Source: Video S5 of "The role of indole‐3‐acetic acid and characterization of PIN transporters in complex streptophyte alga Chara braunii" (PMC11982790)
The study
The authors examine how the green alga Chara braunii responds to the auxin indole-3-acetic acid (IAA), and characterise two of its PIN auxin-carrier homologs.

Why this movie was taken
It belongs to a set comparing cytoplasmic streaming after solvent (DMSO), IAA or benzoic acid (BA), each acid at 0.1 and 1 µM. BA is an aromatic acid used as a comparison for IAA. This is the 1 µM BA condition. A thallus tip with a whorl of branchlets was cut from a 3-week-old culture, rested 15 min in its medium, then mounted in a drop of medium with BA. Filming began 1 min after treatment. It is a single colour transmitted-light view of branchlet internodal cells, with no fluorescent marker. Frame interval and scale are not stated.

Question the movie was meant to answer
How does material move inside branchlet internodal cells in 1 µM BA, in which directions and how fast?

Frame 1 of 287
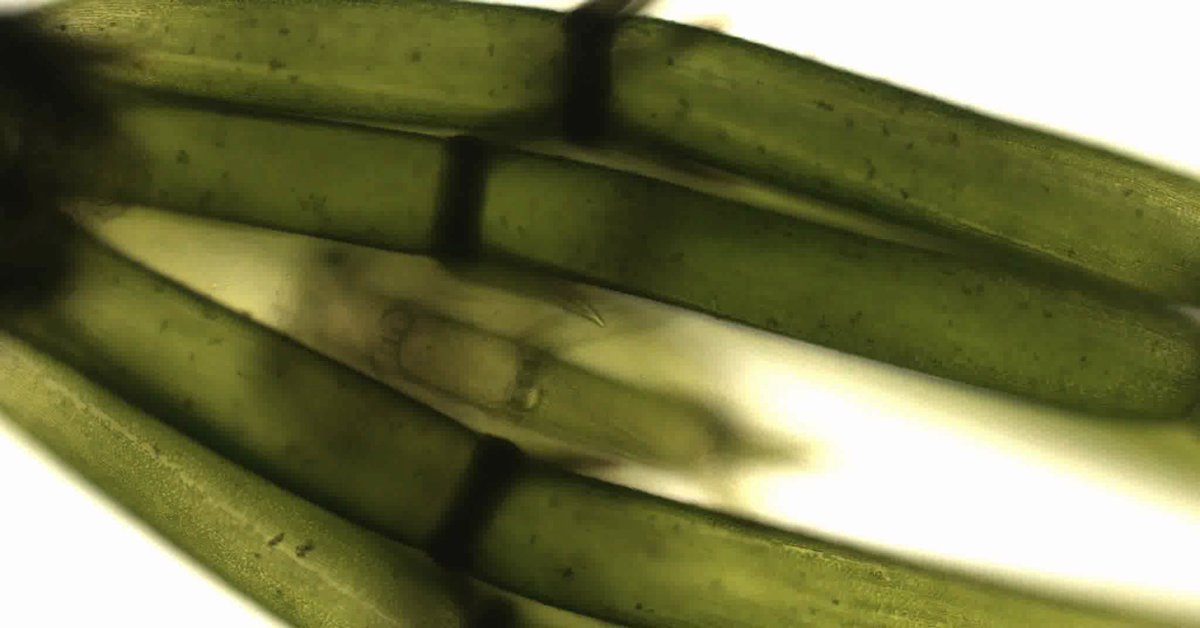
Each branchlet of this *Chara braunii* whorl is a chain of giant internodal cells, joined through small-celled nodes that appear as dark cross-bands because they are thick and dense. The branchlets converge on the even darker stem node. Between them lies a smaller axis of short cells with a pointed tip, probably a younger or terminal part of a branchlet.

In characean internodes generally, chloroplasts sit fixed in the cortical cytoplasm, and actin bundles run along their inner face. Myosin XI pulls endoplasmic membranes along these bundles at tens of micrometres per second, dragging the surrounding fluid into a continuous loop around the central vacuole. Opposite actin polarity drives two opposing streams, separated by a chloroplast-free neutral line. The outermost internode shows what is probably this line, a pale stripe running lengthwise through its granular chloroplast layer.

The experiment asks whether 1 µM benzoic acid, an aromatic acid without auxin's indole structure, alters this transport, helping separate IAA-specific effects from those of a generic acid.

The cells look intact, with evenly green chloroplast layers and no visible collapse. Scattered dark specks could be inclusions carried by the stream or deposits on the wall; a single frame cannot distinguish them or show whether streaming is running.

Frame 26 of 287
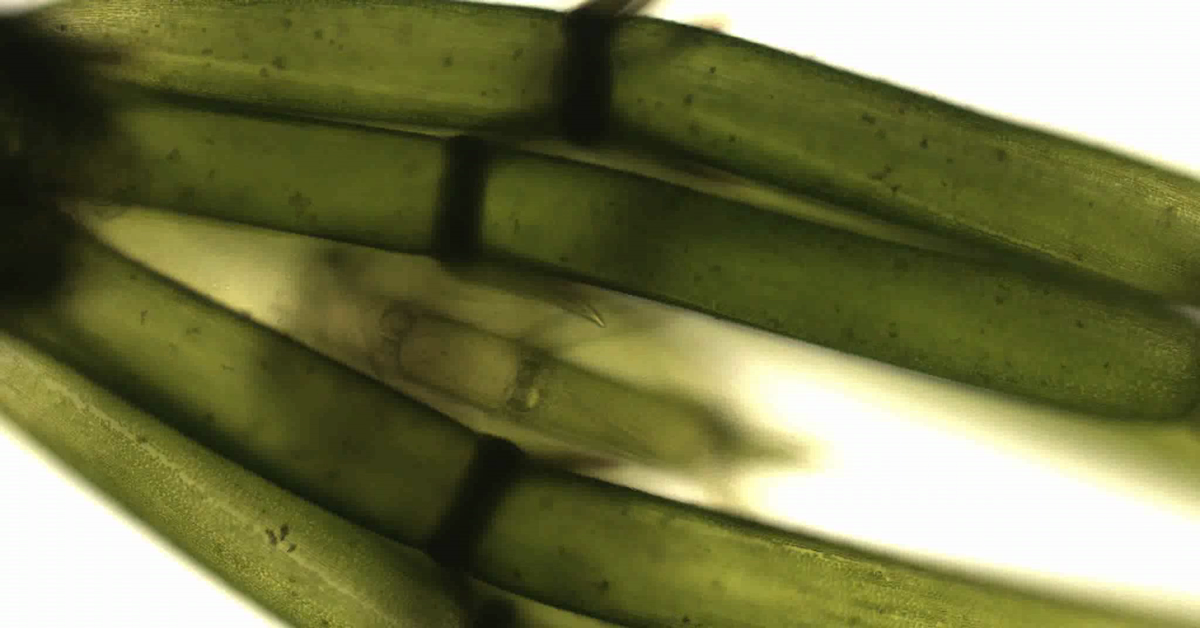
Cytoplasmic streaming is running in 1 µM BA, and several internodes already show both arms of their loop. In the uppermost branchlet's basal internode, inclusions on the outer side travel away from the stem node by about a third of the cell's width, while others near the inner flank return stemward by about a fifth. The uppermost outer internode is arranged the same way, with stemward inclusions beyond its pale lengthwise line. In the lower branchlet's basal internode, several specks creep together stemward. Walls, nodes and chloroplast texture stay put, so the moving specks are inclusions inside the cells, carried by endoplasm or by the vacuolar sap it drags.

In the outermost internode, small inclusions on the outer flank run away from the stem node by about half the cell's width, while on the flank facing the lower branchlet they go stemward. Two dark clumps at the pale stripe between these streams travel less. The leading one turns through upright almost in place, its inner end swinging stemward, and the trailing one closes on it and splits in two. Such turning is what shear between opposing streams produces, so the stripe is probably the neutral line.

Actin–myosin transport therefore has not been blocked. Whether BA alters its speed needs the frame interval, scale and DMSO control.

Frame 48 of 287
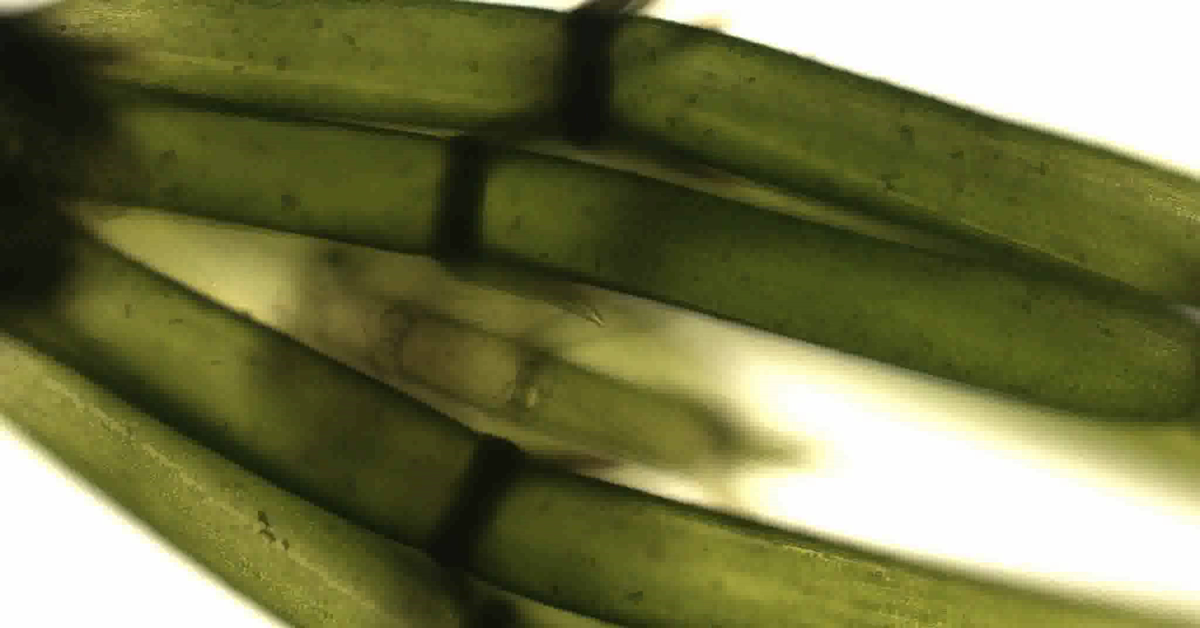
Streaming persists in 1 µM BA, and the lower branchlet's basal internode now shows both arms of its loop. Inclusions on the face toward the inner axis move steadily stemward, by roughly a tenth of the cell's width, while a few near the opposite flank edge away from the node by slightly more. Opposing tracks within one cell are what actin bundles of opposite polarity would produce. The uppermost basal internode keeps its outward and stemward arms too.

In the outermost internode, the larger part of the trailing clump overtakes the leading clump on the side facing the lower branchlet. The clump it passes keeps turning, until it lies along the pale stripe, and a smaller remnant lags behind both. A body displaced slightly into the stemward stream would outrun one lying on the neutral line this way, because flow speed changes steeply there.

The chloroplast layer's later loss of grain is video compression, which also holds many inclusions nearly still over the last ten frames, so neither is evidence of BA damage or of slowing.

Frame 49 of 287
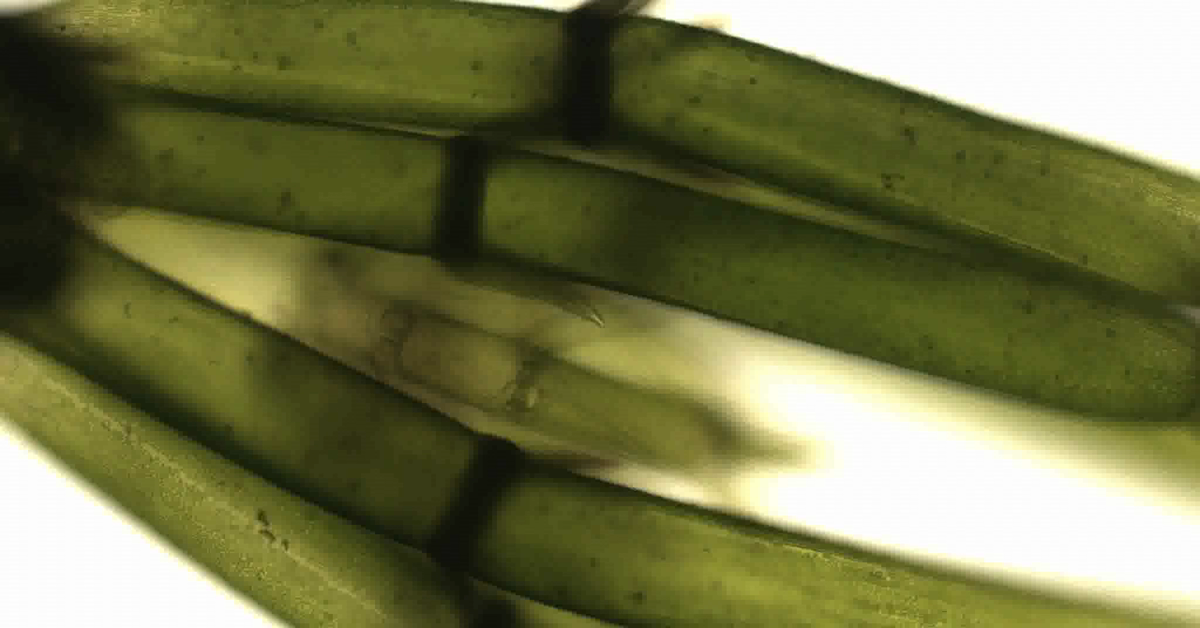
The internodes keep streaming across this single-frame step. Inclusions in every cell followed shift along their own stream, stemward in the lower branchlet's stemward arm and outward in the uppermost branchlet's outer arms, typically by 1–3% of the cell's width. That is about twice the usual advance per frame, but it is not a burst of motor activity: compression had held the inclusions almost still just before, and the redraw lets the picture catch up.

The upper two branchlets seem to gain sharper, more numerous specks as their chloroplast layers regain grain at the same instant. The inclusions were already there and did not arrive or form. The abrupt return of grain supports the earlier reading that its loss was not BA damage: the chloroplast layer still looks continuous and intact.

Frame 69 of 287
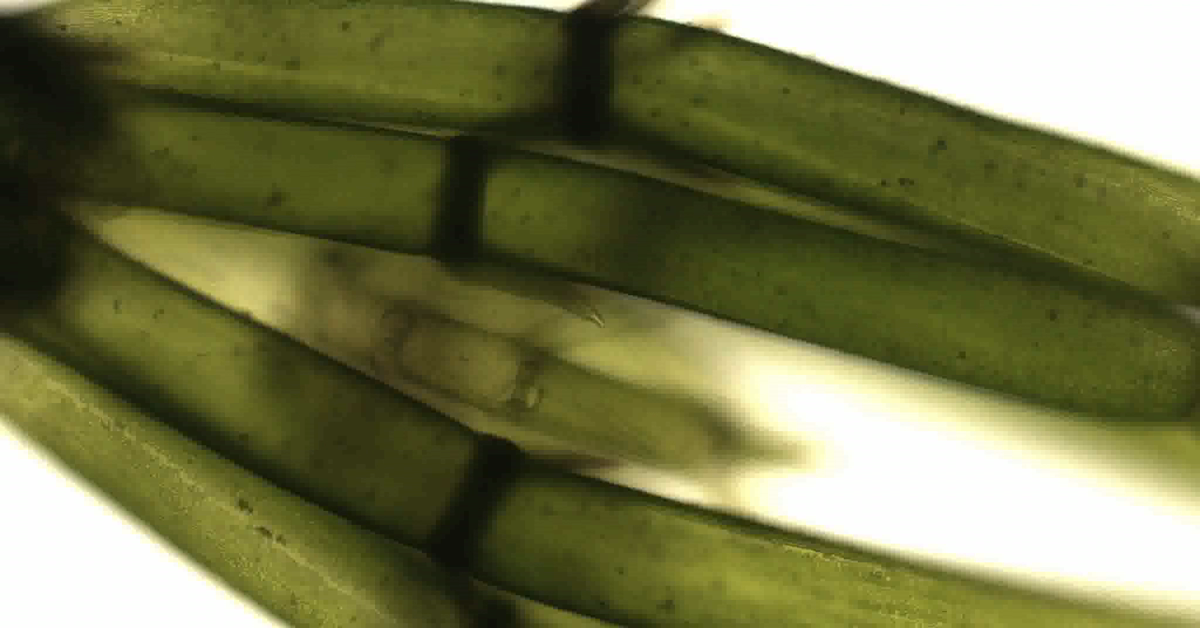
Both arms of the streaming loop persist in the lower branchlet's basal internode. Several inclusions near the inner-axis side continue stemward by about a tenth of the cell's width, while others near the opposite flank, including a conspicuous dark one, travel steadily away from the node by a similar distance.

In the outermost internode, the clump that had overtaken the other now draws clear of it, advancing stemward on the side facing the lower branchlet. The overtaken clump lies along the pale stripe with the small remnant close behind, and both move little. Separate bodies at different distances from a neutral line would part like this. Inclusions on the outer flank run the opposite way, by about 40% of the cell's width.

The uppermost branchlet's outer internode also shows both arms. Inclusions across its face move away from the stem node, the quickest by about a third of the cell's width, while a few beyond the pale line go stemward about half as far. These streams outpace the lower basal internode's. Position in the flow could explain that difference, so it is not evidence of a BA effect.

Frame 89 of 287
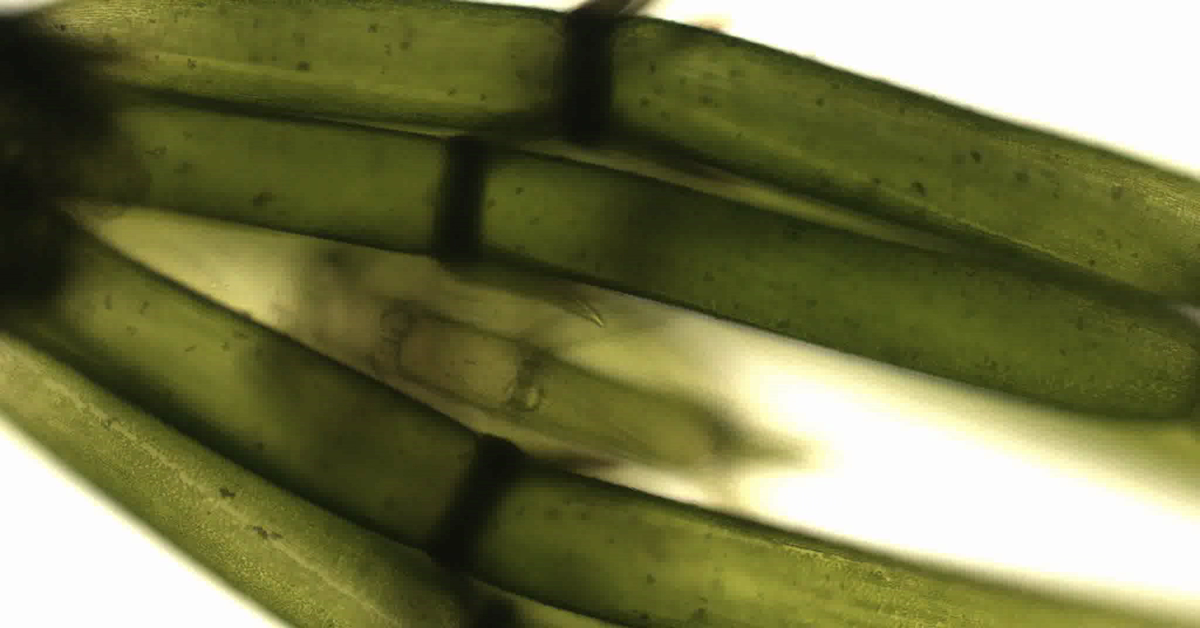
Streaming in the uppermost branchlet's outer internode carries many inclusions together. Those near its outer flank move steadily away from the stem node by a quarter to a third of the cell's width. Beside the pale line, a close pair spreads apart: the larger member goes outward less than half as far, while the smaller one creeps stemward. Other inclusions beyond the line also travel stemward. The two bodies therefore part in opposite directions, and the pale line is probably this cell's neutral line.

In the second branchlet, inclusions in the outer internode move away from the stem node by about a quarter of the cell's width, while a clump in the basal internode creeps stemward. Each internode is a separate cell with its own loop, so opposite directions across a node need not conflict.

In the outermost internode, the leading clump pulls farther stemward of the lagging pair, consistent with continued shear. The steady tracks give no sign of stalling in BA.

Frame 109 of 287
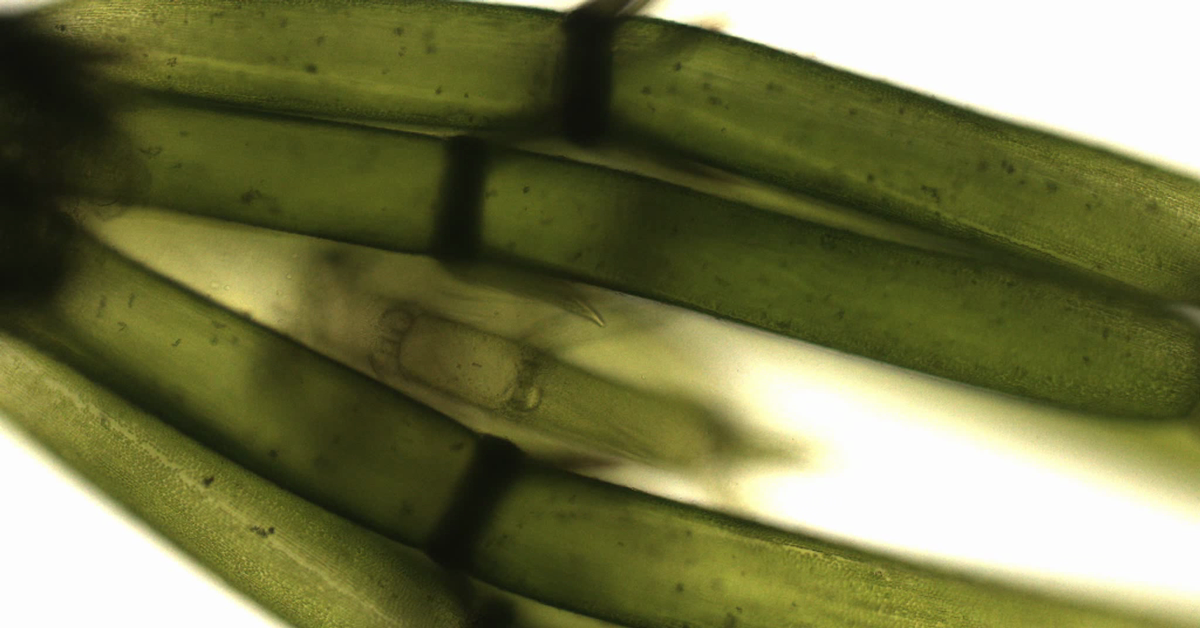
The internodes keep streaming in 1 µM BA without any visible slowing. In the uppermost branchlet's outer internode, inclusions along the outer flank again travel away from the stem node by a quarter to a third of the cell's width. The clump closer to the second branchlet covers less than half that distance, and the small speck it left behind edges stemward beside the pale line, as expected if actin tracks of opposite, fixed polarity lie on either side.

The uppermost basal internode carries inclusions both ways: outward across most of its face by about a quarter of the cell's width, and stemward near the inner flank by a fifth.

In the outermost internode, the leading clump advances stemward while the lagging material beside the pale stripe hardly moves, widening their gap by about a third or slightly more. This supports slow flow near a neutral line. On that cell's two flanks, free inclusions run in opposite directions by about 40% of its width, the fastest transport in view.

In the lower branchlet's basal internode, the dark inclusion near the flank continues away from the node.

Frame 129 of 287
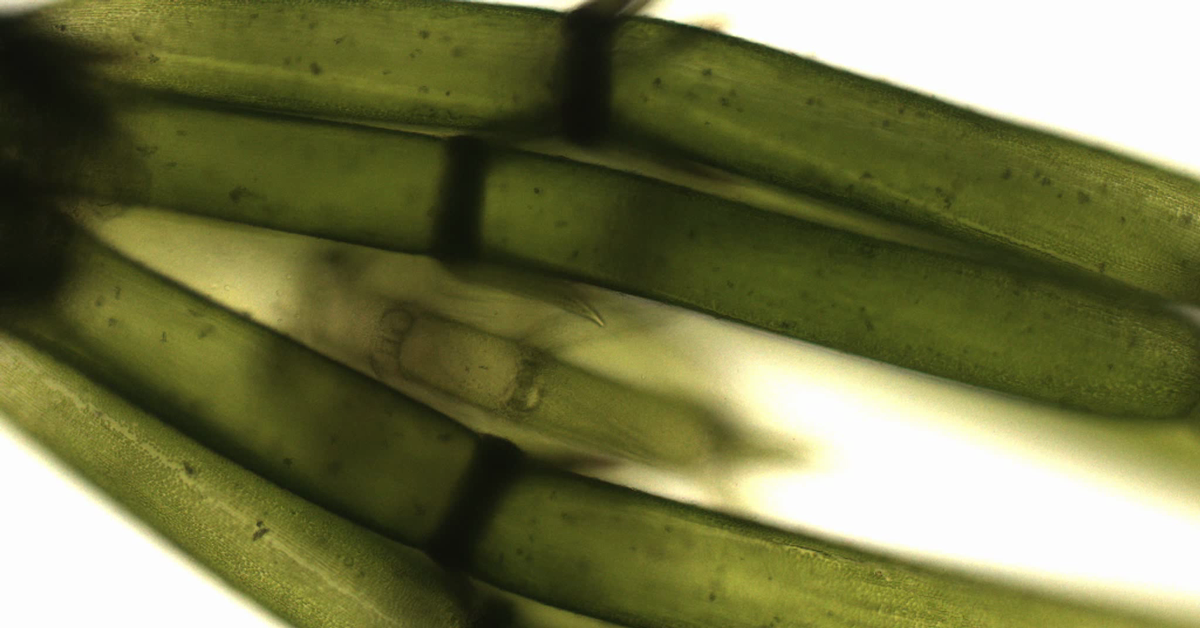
The internodes keep streaming at an unchanged pace, and the uppermost branchlet's outer internode shows a graded flow with its return stream. Inclusions near its outer flank travel away from the stem node by a quarter to a third of the cell's width. A clump deeper across the face covers roughly half that, a small speck beside the pale lengthwise line edges slightly stemward, and blurred inclusions beyond the line move stemward by about a fifth of the width. Flow that falls off toward this line and reverses across it identifies it as a neutral line.

In the second branchlet, inclusions in the outer internode move steadily outward, while the basal clump continues stemward.

In the outermost internode, the leading clump pulls farther ahead. The lagging clump swings toward upright almost in place, and the small body behind it passes around its inner side toward the stem node. Both motions have the sense that opposing flows across the stripe would impose, which favours shear over firm attachment. The lower branchlet's basal cell keeps both opposing arms, so fixed actin polarity probably still directs transport in BA.

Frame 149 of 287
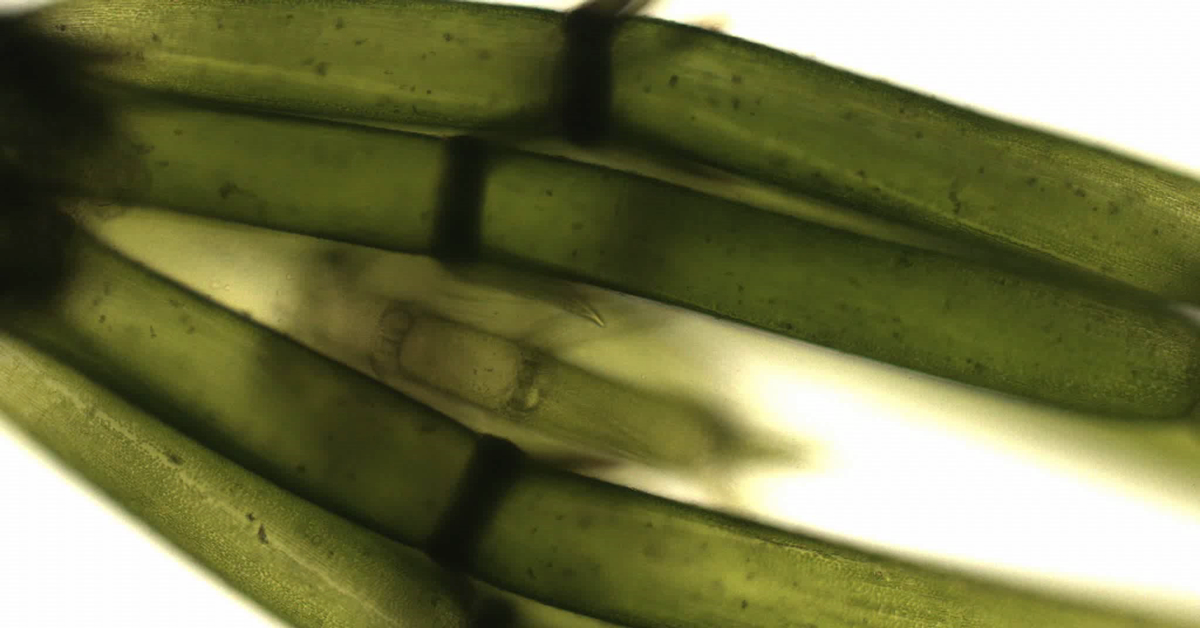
The internodes keep streaming in 1 µM BA with no visible slowing. In the uppermost branchlet's outer internode, a group of inclusions near the outer flank holds its formation while moving away from the stem node by a quarter to a third of the cell's width, matching earlier intervals.

A deeper clump in that cell covers much less of this distance and is drawn out more across the cell as it goes. The small speck beside the pale line creeps stemward, and larger, blurred inclusions beyond the line move stemward by about a quarter of the width. A loose clump deforming where the flow slows and reverses fits shear near a neutral line better than inclusions merely lying at different depths.

In the outermost internode, the leading clump keeps advancing stemward. The small dark body that came around the lagging clump moves ahead along the pale stripe by about a tenth of the cell's width, while the lagging clump turns through upright and stays in place.

In the second branchlet, the basal clump continues stemward and inclusions in the outer internode continue outward, consistent with a separate, stable loop in each cell.

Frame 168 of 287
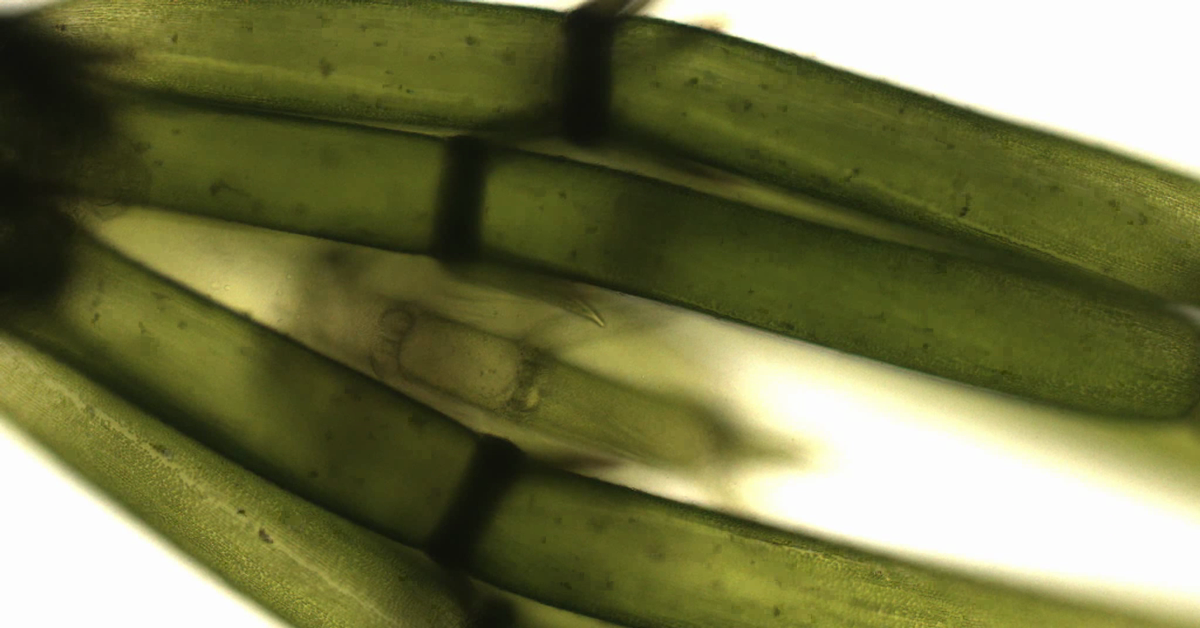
The internodes keep streaming at a similar pace in 1 µM BA, and bodies near two pale lines behave as if opposing flows are acting on them. In the outermost internode, the small dark fragment advances stemward along the stripe by about a tenth of the cell's width, while the compact rear clump tilts over and edges slightly away from the stem node. On the side facing the lower branchlet, a faint ring-shaped body is carried stemward at the full pace of that stream. Opposite displacements along the stripe support a neutral line more directly than lag alone, although the rear clump's shift is small.

In the uppermost outer internode, inclusions nearer the outer flank still travel outward by a quarter to a third of the cell's width. The elongated clump farther across the face swings from upright to slanted and moves only a little outward. The small speck on its stemward side creeps stemward, and inclusions beyond the pale line go the same way by about a sixth of the width. Rotation between an outward and a stemward stream explains the clump's turn.

The second branchlet's basal clump still creeps stemward.

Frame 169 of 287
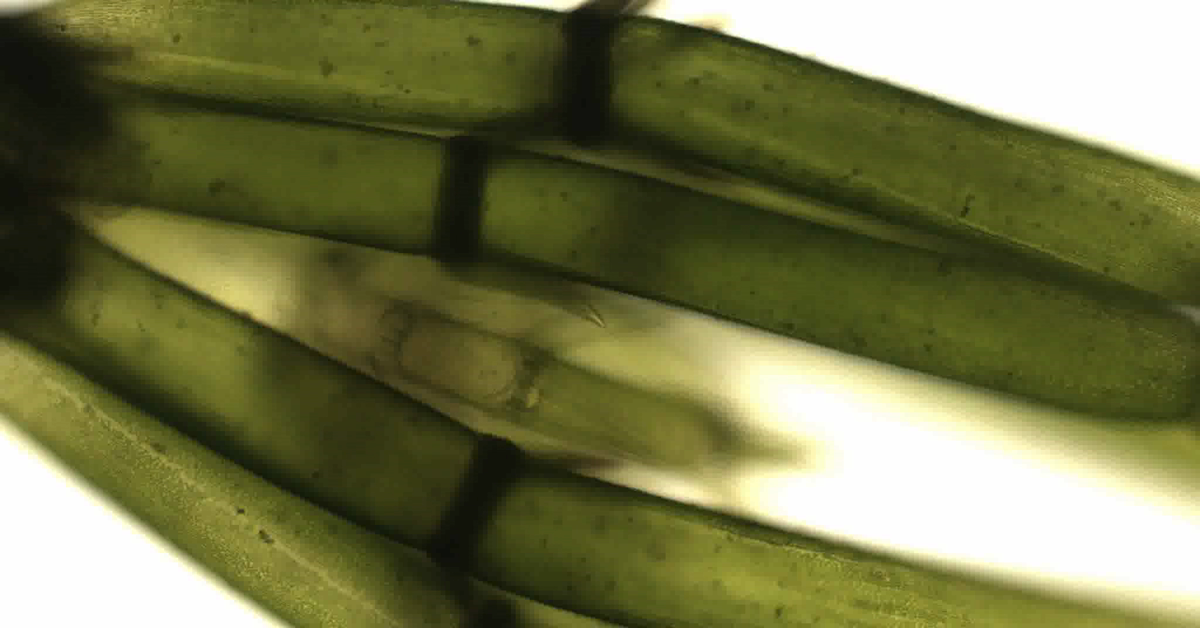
The internodes keep streaming across this single-frame step. Inclusions in all four branchlets shift along their own stream by about 2% of the cell's width, outward or stemward according to the arm they are in. This is nearly twice the usual advance per frame, because compression held the picture just before and the redraw catches up; it is not an acceleration.

The chloroplast layers, and the inner axis too, lose fine grain at the same instant, which marks a compression refresh and not a change in the chloroplasts. Several inclusions become distinct at once in the second branchlet's outer internode, so they were probably already there but masked.

In the uppermost outer internode, the slanted clump beside the pale line keeps its tilt through the redraw, so its reorientation is unlikely to be an image artefact. The outermost internode's fragments hold their order along the pale stripe.

